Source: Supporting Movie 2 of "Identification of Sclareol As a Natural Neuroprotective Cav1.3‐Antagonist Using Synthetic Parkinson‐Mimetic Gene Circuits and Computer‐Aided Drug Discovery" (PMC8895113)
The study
The authors screen plant compounds for blockers of L-type calcium channels, then test one of them, sclareol, in a mouse model of Parkinson's disease. The toxin 6-OHDA, which damages dopamine neurons, is infused once, on one side only, through a cannula above the substantia nigra. Mice get sclareol (55 mg/kg) or vehicle by daily injection, from two days before the toxin until 30 days after it.

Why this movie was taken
It shows one example sclareol-treated mouse; a companion movie shows a vehicle-treated one. Top: the mouse exploring an open arena, carrying head-mounted imaging hardware. Bottom: calcium activity of neurons in the dorsal striatum, on the same side as the toxin, seen through an implanted lens with a miniature microscope; neurons express the calcium sensor GCaMP6m (brighter when calcium rises). Left: baseline session, before the toxin. Right: day 30. Played at 4 times real speed; no clock or scale bar.

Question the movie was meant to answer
In a sclareol-treated mouse, how do movement in the arena and striatal calcium activity at day 30 compare with baseline?

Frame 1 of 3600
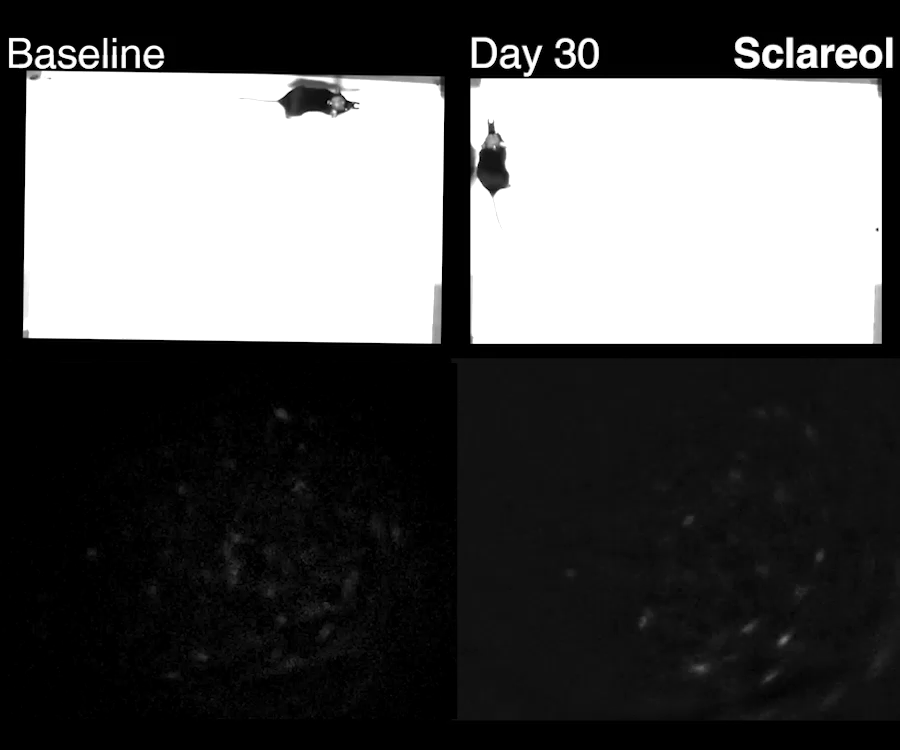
The dorsal striatum helps select and invigorate movement. About 95% of its neurons in rodents are spiny projection neurons, so most cells seen here are probably of that type. Cortex and thalamus excite them, and nigral dopamine tunes them, raising the excitability of direct-pathway cells through D1 receptors and restraining indirect-pathway cells through D2. They are normally quiet, and small, shifting groups fire around movements. GCaMP6m reports the calcium that enters with such firing, but this view cannot separate the two pathways.

6-OHDA enters dopamine neurons through their transporters and kills them by oxidative stress. Loss on one side typically slows mice, biases turning toward the lesion and disturbs striatal ensembles. L-type channels, notably Cav1.3, load nigral neurons with calcium during pacemaking, so blocking them might spare these cells; sclareol tests that idea.

At this instant, a sparse set of striatal neurons has raised calcium in both sessions, roughly a dozen or more scattered cells in each. The day 30 cells look brighter, but display scaling probably differs, so that is not evidence of greater activity. In both sessions the mouse hugs a wall, as mice commonly do, with its body straight rather than curled to one side. A single frame cannot show speed or turning bias.

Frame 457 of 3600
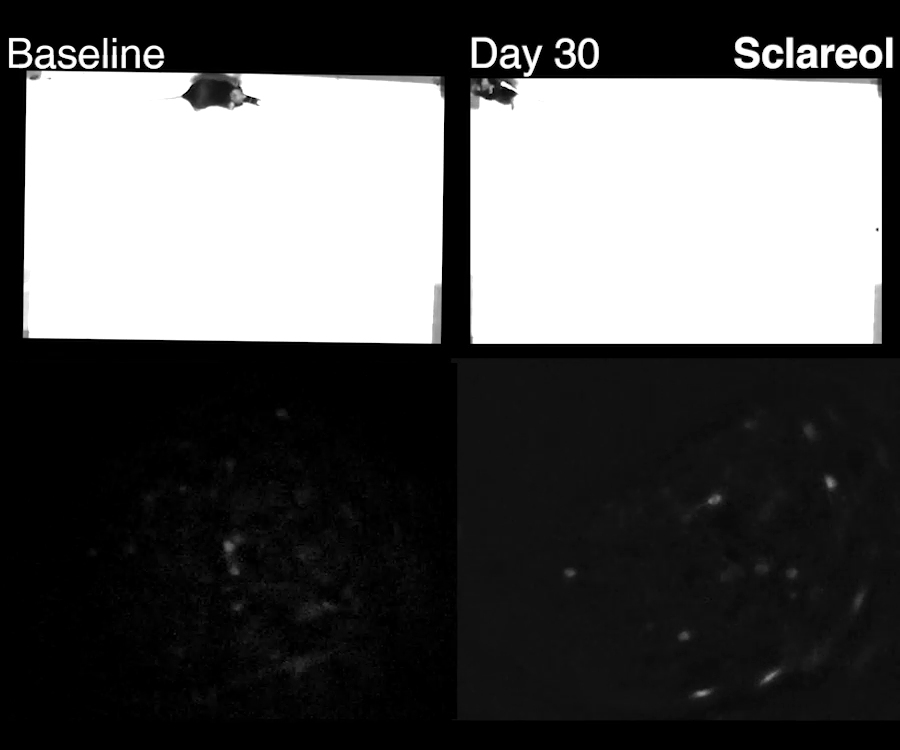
The striatal network at day 30 is nearly silent while the mouse rests and switches on abruptly as it rises to leave. After crossing to the far corner, the mouse sits there for most of this interval with only small postural shifts, and usually no more than two neurons show raised calcium; a few peripheral and lower cells flare once without travel. Then, while it is still in the corner but foreshortened against the wall, probably rearing, more than 30 sites light up together. A dozen or more stay active as it turns and runs to the opposite corner, some at the same sites as at the start and others new. Their return argues that the quiet spell was physiological rather than lost focus or sensor.

Spiny projection neurons rest at a hyperpolarized potential, so during immobility cortical and thalamic input is probably too weak to fire them; in other mice their activity rises with running speed and falls soon after movement ends [PMC8163504]. The baseline mouse follows the same pattern. It falls almost silent while it sits by the wall early on, about 40 sites light up as it takes off, and a shifting set stays active while it keeps relocating.

So day 30 retains movement-linked activity. The long pause could be ordinary rest or reduced drive to move; this stretch cannot tell.

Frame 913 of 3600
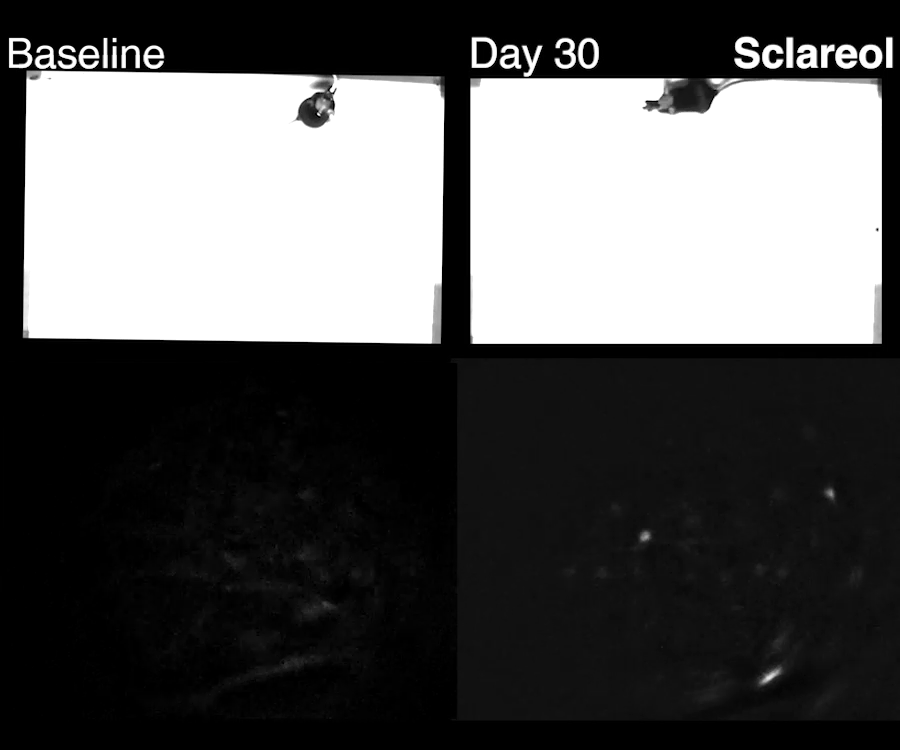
Each bout of behaviour recruits a different group of striatal neurons at day 30, and some groups are large. After running down the side wall the mouse foreshortens against a near corner, probably rearing, and nearly 40 sites light up together. About 25 more sites light up in each of two later bursts, one as it runs along the near wall and one as it probably rears beside a far corner. Between these bouts, while it sits in one far corner and then pauses in the other, the network is almost silent. Curved outlines near the lens edge show some image motion during the bursts, but bright cells stay at fixed sites, so the bursts are mainly calcium.

The active cells change along the way. A pair lights up on the side wall that is not prominent at the other moments, while some cells reappear in several bouts. Such partial reuse fits ensembles tied to particular actions, probably set by changing cortical input.

The baseline mouse covers about the same distance here, roughly 11 arena depths in each session, which argues against a persistent inability to move at day 30. Its network also bursts during runs and falls quiet when the mouse holds a foreshortened pose at the wall, so silence still goes with stillness in both sessions. Baseline's lingering faint streaks are probably tissue background, not firing cells.

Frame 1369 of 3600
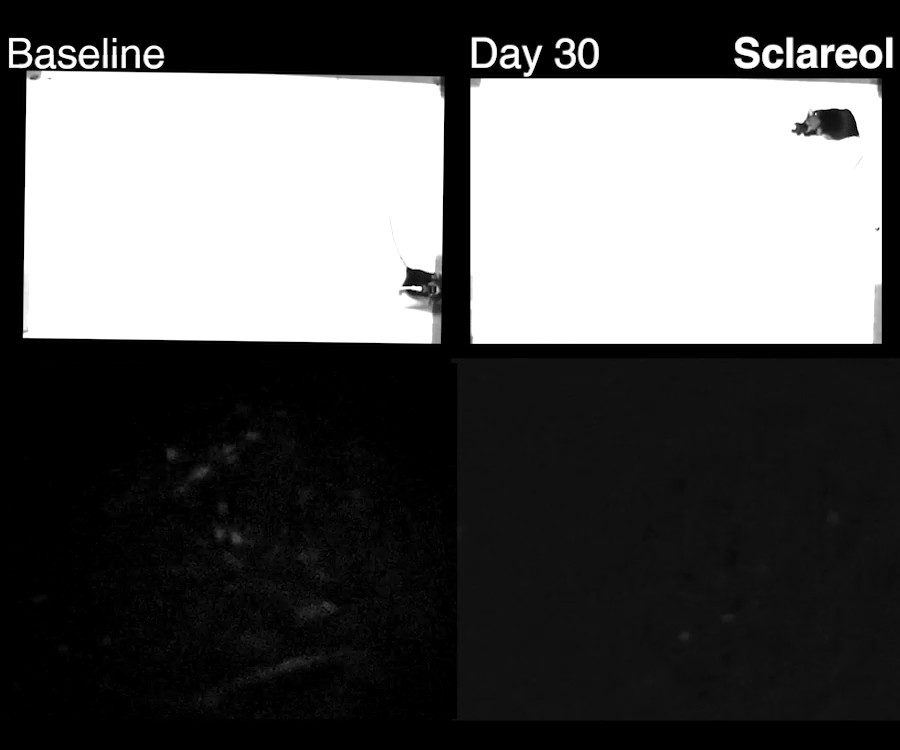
The day 30 striatum again waxes and wanes with the mouse's bouts of action. It is nearly silent while the mouse lingers in a far corner, until the mouse foreshortens there, probably rearing, and about 26 sites light up. A smaller crowd accompanies the dash along the far wall. At the other side, near silence alternates with about 16 active sites on two corner visits. Once the mouse has crossed back, up to 27 sites are active as it runs out from the near wall, and by the far corner the network is nearly silent again. Excitatory drive probably rises and falls between action phases, since the cells recover too readily for silence to mean damage.

The baseline mouse roams further here, about 13 arena depths against 8. Its network also drops to no clearly active cell while it pauses in a far corner, then about 25 sites light up as it runs off; a central group recurs across several positions while others come and go. In both sessions neighbouring cells sometimes light together, as in other striatal imaging, where nearby spiny neurons tend to be co-active.

So locomotion and flexible recruitment persist at day 30, and silence at rest occurs in both sessions. Neither fact shows preserved dopamine: mice with one-sided dopamine loss also keep moving spontaneously [PMC8163504].

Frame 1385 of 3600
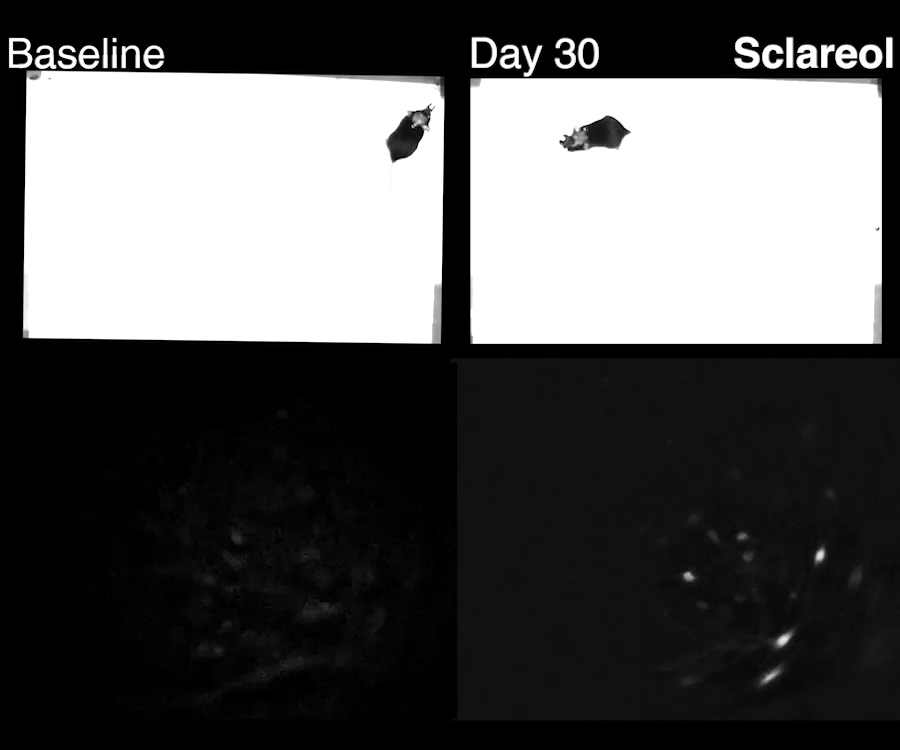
At day 30 the striatal network goes from near silence to strong, sequential recruitment as the mouse sets off along the far wall. A cell at the side of the group brightens first and then fades, a central cell peaks next, and finally three cells along the lower side, including a pair close together, become brightest. This handover suggests that different spiny neurons fire at successive moments of one run, their calcium then decaying at GCaMP6m's slow pace. Thin processes around the brightest cells are probably dendrites filling with calcium as spikes spread back into them.

The baseline mouse leaves the wall and heads for the far corner. Its upper group fades, a different and larger set of more than 20 sites lights up midway, and by the corner only about seven weaker ones remain. A rise and fall of recruitment within one run is therefore common to both sessions.

The day 30 mouse covers over half the wall without circling, so this run shows no strong turning bias, but cannot prove dopamine was spared.

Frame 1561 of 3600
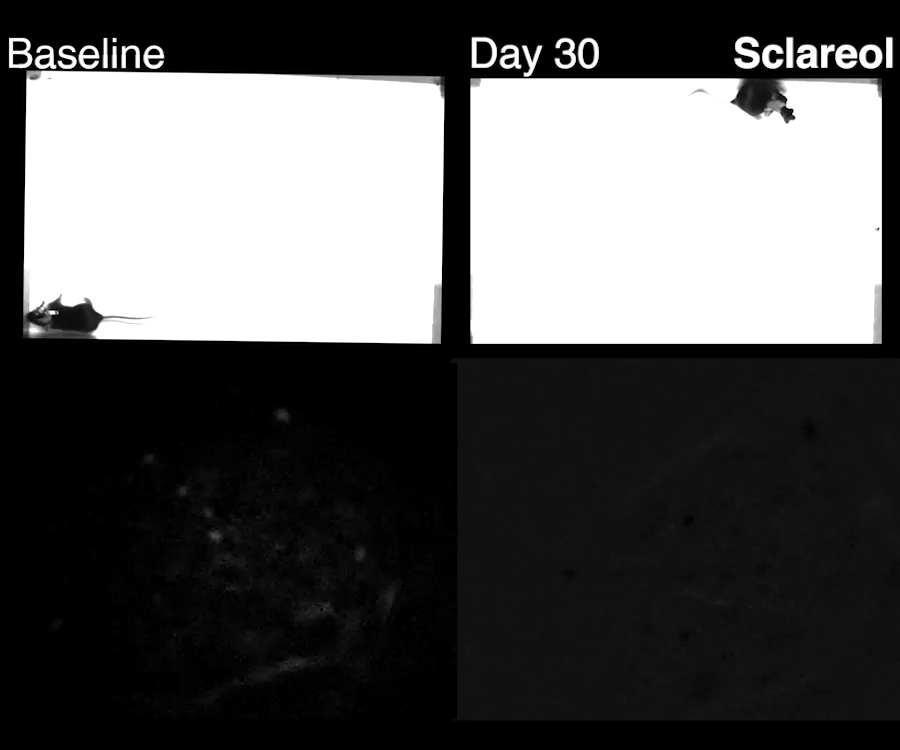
At day 30 the striatal network shuts down as the mouse stops travelling, again linking silence with stillness. The mouse reverses, reaches the other half of the far wall and stays there, only shifting its posture. The strong ensemble fades on the way and is gone soon after arrival. Two cells and then another sparse set brighten during the stay before silence returns, so small actions or sensory input probably still recruit a few spiny neurons. Dark spots in the quiet field sit where cells light up at other moments, so they are probably quiet cells below their reference level rather than lost cells.

The baseline mouse meanwhile runs to one far corner, back along the wall and round to the near corner, covering more than three times the distance. One peripheral cell brightens on the outward run, flares on the return and brightens again at the near corner, so it is not tied to one heading; other upper cells flare with it on the return. This stretch favours baseline for locomotion, but one pause cannot establish impairment.

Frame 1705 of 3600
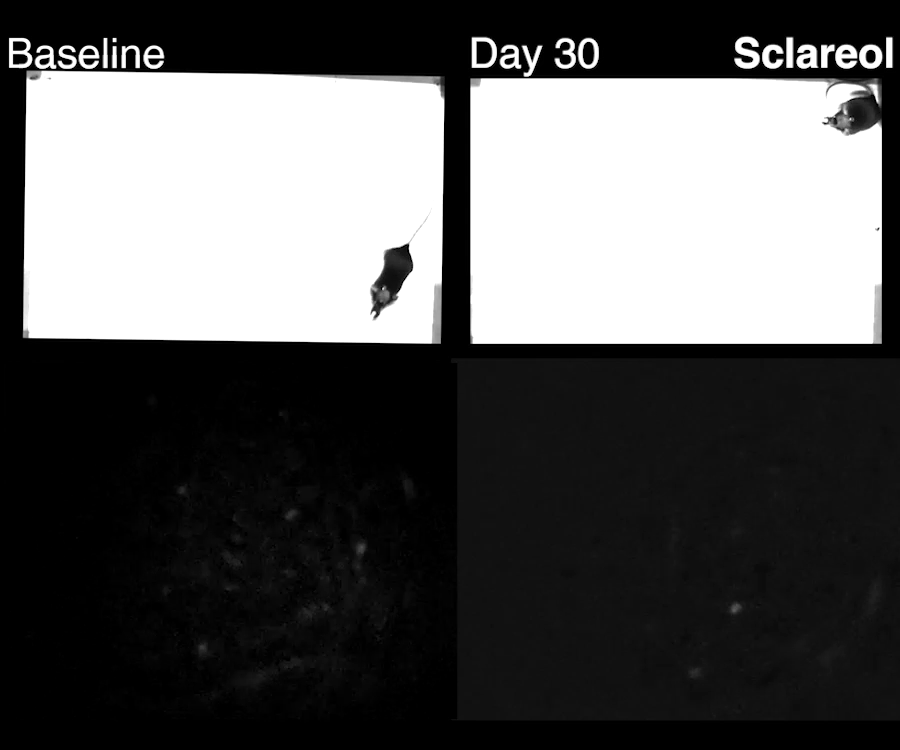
At day 30 the striatal network stays mostly quiet as the mouse shifts along the wall into the corner and lingers there, but small groups of neurons fire as it reorients. As it first swings out from the wall before moving, one central cell with thin, probably dendritic, processes flares with a few others, and they fade by the time it reaches the corner. Several scattered cells brighten after its head has swung from the far wall toward the side wall, fade while it holds that pose, and then two cells light up once it has turned to face out. Turning in place thus probably brings enough cortical drive to recruit a few spiny neurons without travel. The corner left little room to turn the other way, so this says nothing about lesion-side bias.

The baseline mouse meanwhile crosses to the far wall, turns there and heads back toward the near wall. Its neurons are nearly quiet on arrival; an upper group flares as it leaves the wall, then gives way to a dimmer, different set.

Baseline again travels further, but the day 30 mouse can still turn freely.

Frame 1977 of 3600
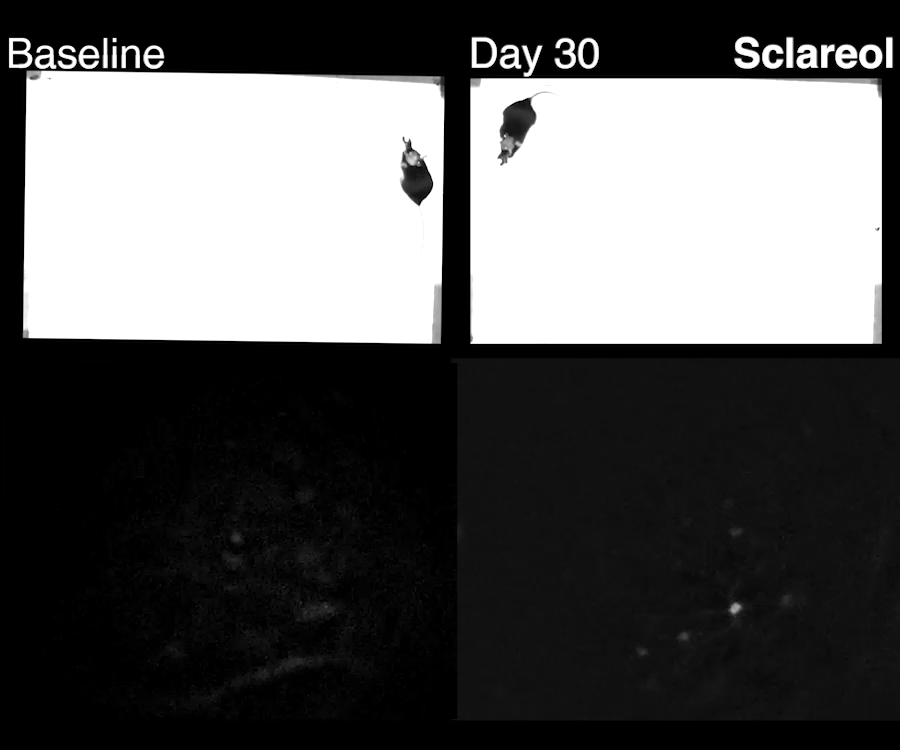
The day 30 striatum recruits neurons in bursts as the mouse turns, leaves its corner and finally runs. In the corner, it swings toward the side wall and back; a lower pair with bright processes and a few distant cells then flare, but are silent while it faces along the far wall before departing. A lower side group lights up during the run, and arrival is nearly silent. In the new corner a single upper cell fires first. The broadest group of the interval, nearly 20 sites, follows as the mouse presses into the corner, and a different set remains once it has turned toward the near wall. The brightest of these appears to be the cell active as the interval began, so one neuron probably serves several contexts, perhaps turning.

The swing and return suggest turns in both directions, so I was too strict in saying the corner told us nothing about bias; a rigid one is unlikely.

The baseline mouse loops widely, crossing open floor while its ensembles change. A central pair recurs, and one upper cell flares together with a long, probably dendritic, process. Activity is weak as it heads up the side wall, so locomotion alone does not set firing. Day 30 travel resumes, but remains less extensive here.

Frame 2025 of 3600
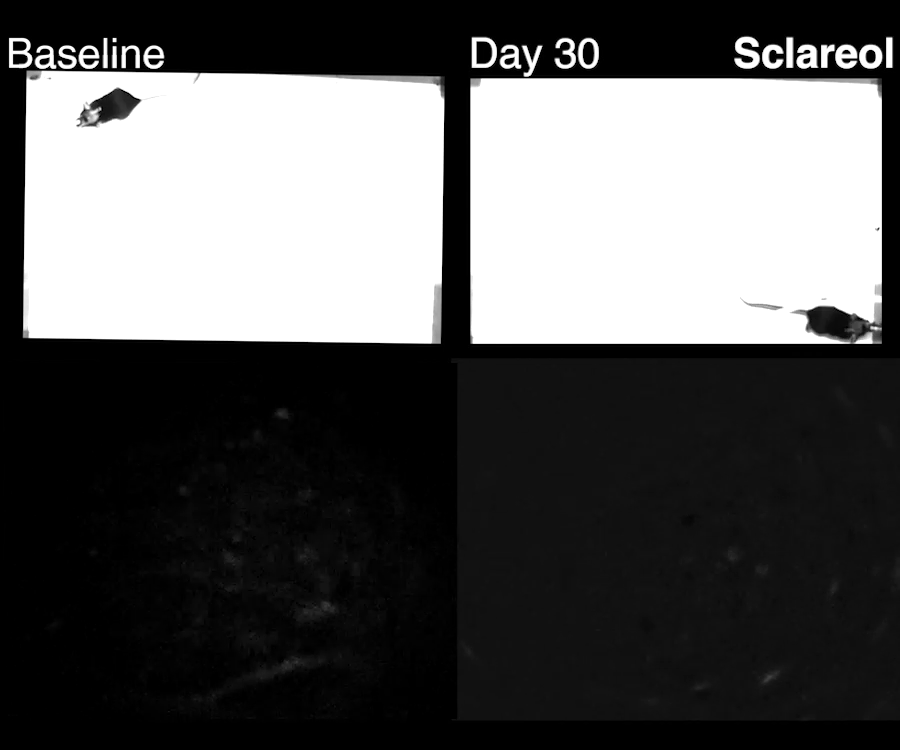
The day 30 striatum recruits its largest group of this stretch around a fast run, then quiets as the mouse stops. The opening ensemble has faded almost completely while the mouse starts slowly down the side wall. A few cells return on the way, about eight are active as it turns the near corner, and a bright, crowded group on the lower side and edge, about 16 sites, lights up early in its dash along the near wall and is still active most of the way along. These cells dim as the mouse slows, and few remain at the next corner. Vigorous running probably brings stronger cortical and thalamic drive. The cells' stretched shapes near the lens edge are probably optical or motion distortion, but several persist afterward, which favours real calcium.

The baseline mouse, after two cells flare along the far wall, lingers there, turning and probably rearing with weak activity. Here day 30 shows the faster, longer run, so my note that its travel was less extensive reflected the moment. The walls forced its turn, so bias remains untested.

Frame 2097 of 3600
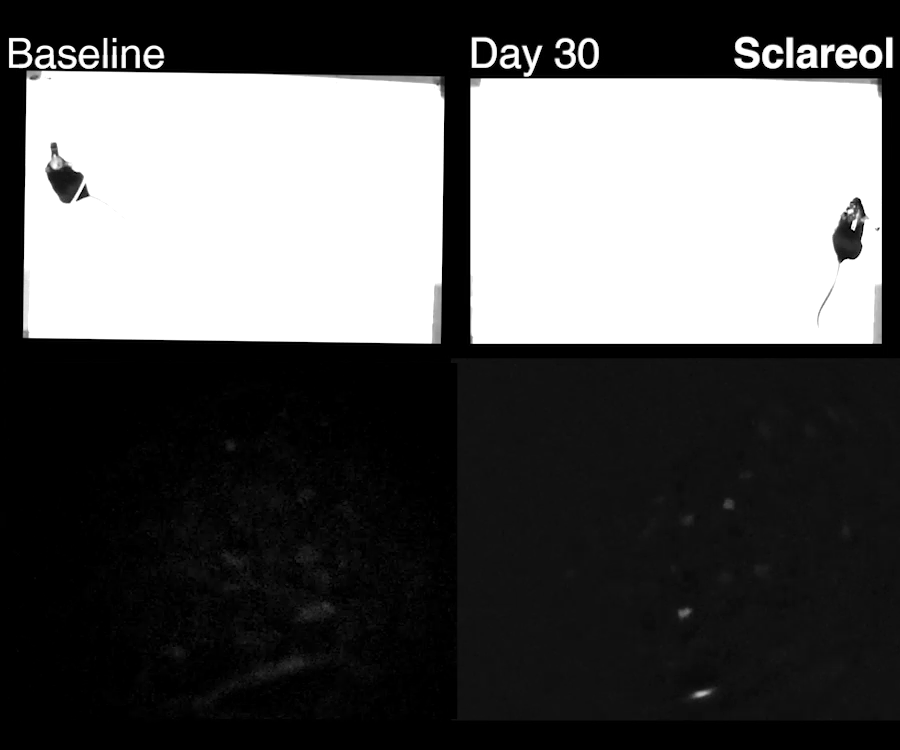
The day 30 striatum hands activity from one set of neurons to another as the mouse turns in the corner and departs. From near silence, a few cells light up while its body curls. A different side group is active once it faces along the near wall, then this fades as it swings round. More than a dozen cells fire as it heads up the side wall, and fewer remain shortly after. One cell at the lower edge stays bright, through continued firing or slow calcium decay.

The mouse apparently makes most of a full turn in one direction, where a quarter turn the other way would have faced it up the wall. That is compatible with a turning bias, but the corner may have guided it and the lesion side is not given.

At baseline, the mouse runs to the near corner, reverses and stops partway back. One central cell flares on the run; a broader group appears as it breaks off and reorients, then fades. In both sessions, changes of action probably recruit ensembles better than speed alone.

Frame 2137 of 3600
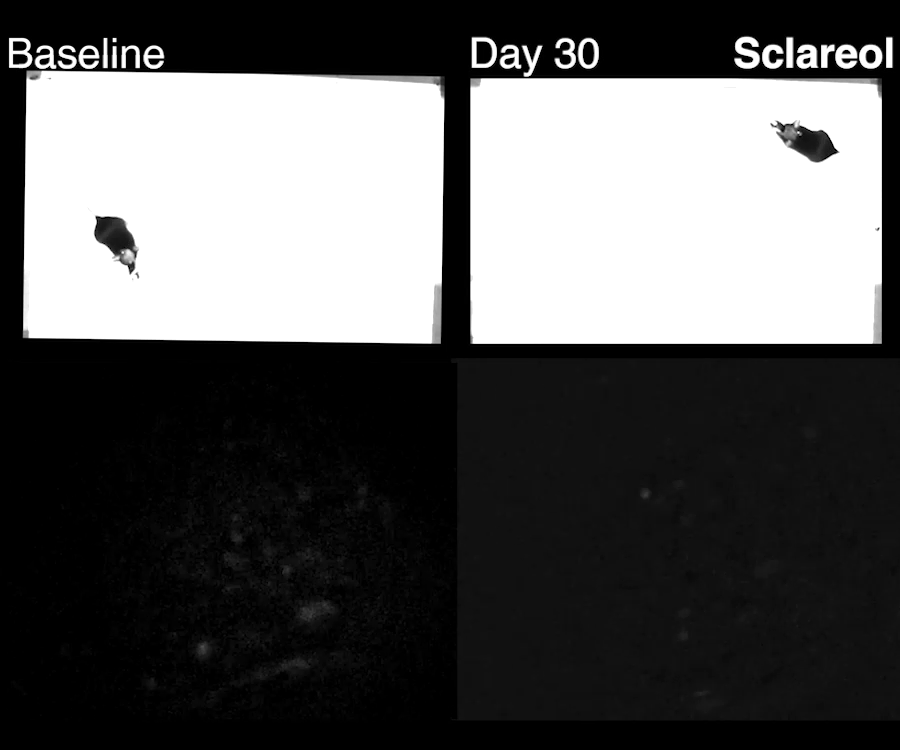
The day 30 striatum hands activity across at least three sets of neurons as the mouse breaks off its climb along the side wall, turns and leaves along the far wall. The departing ensemble fades, then a short upper chain and a separate pair fire while the body curls toward the wall. This set is nearly gone once the mouse faces the far wall; a lower cluster follows, then ten or so scattered cells as it swings onto a new heading. Most are dark soon afterward, though it is still advancing, so choosing a new action probably recruits these cells more than continuing it.

The lower-edge cell dims before its neighbourhood lights again, fitting calcium decay followed by renewed input.

By their shortest paths, the wall-facing turn and final swing go opposite ways, weakening my suspicion of a turning bias.

At baseline, an upper cell and its thin process flare as the mouse turns into the wall; a lower cell replaces it as the mouse departs. Both sessions thus show sequential recruitment around reorientation.

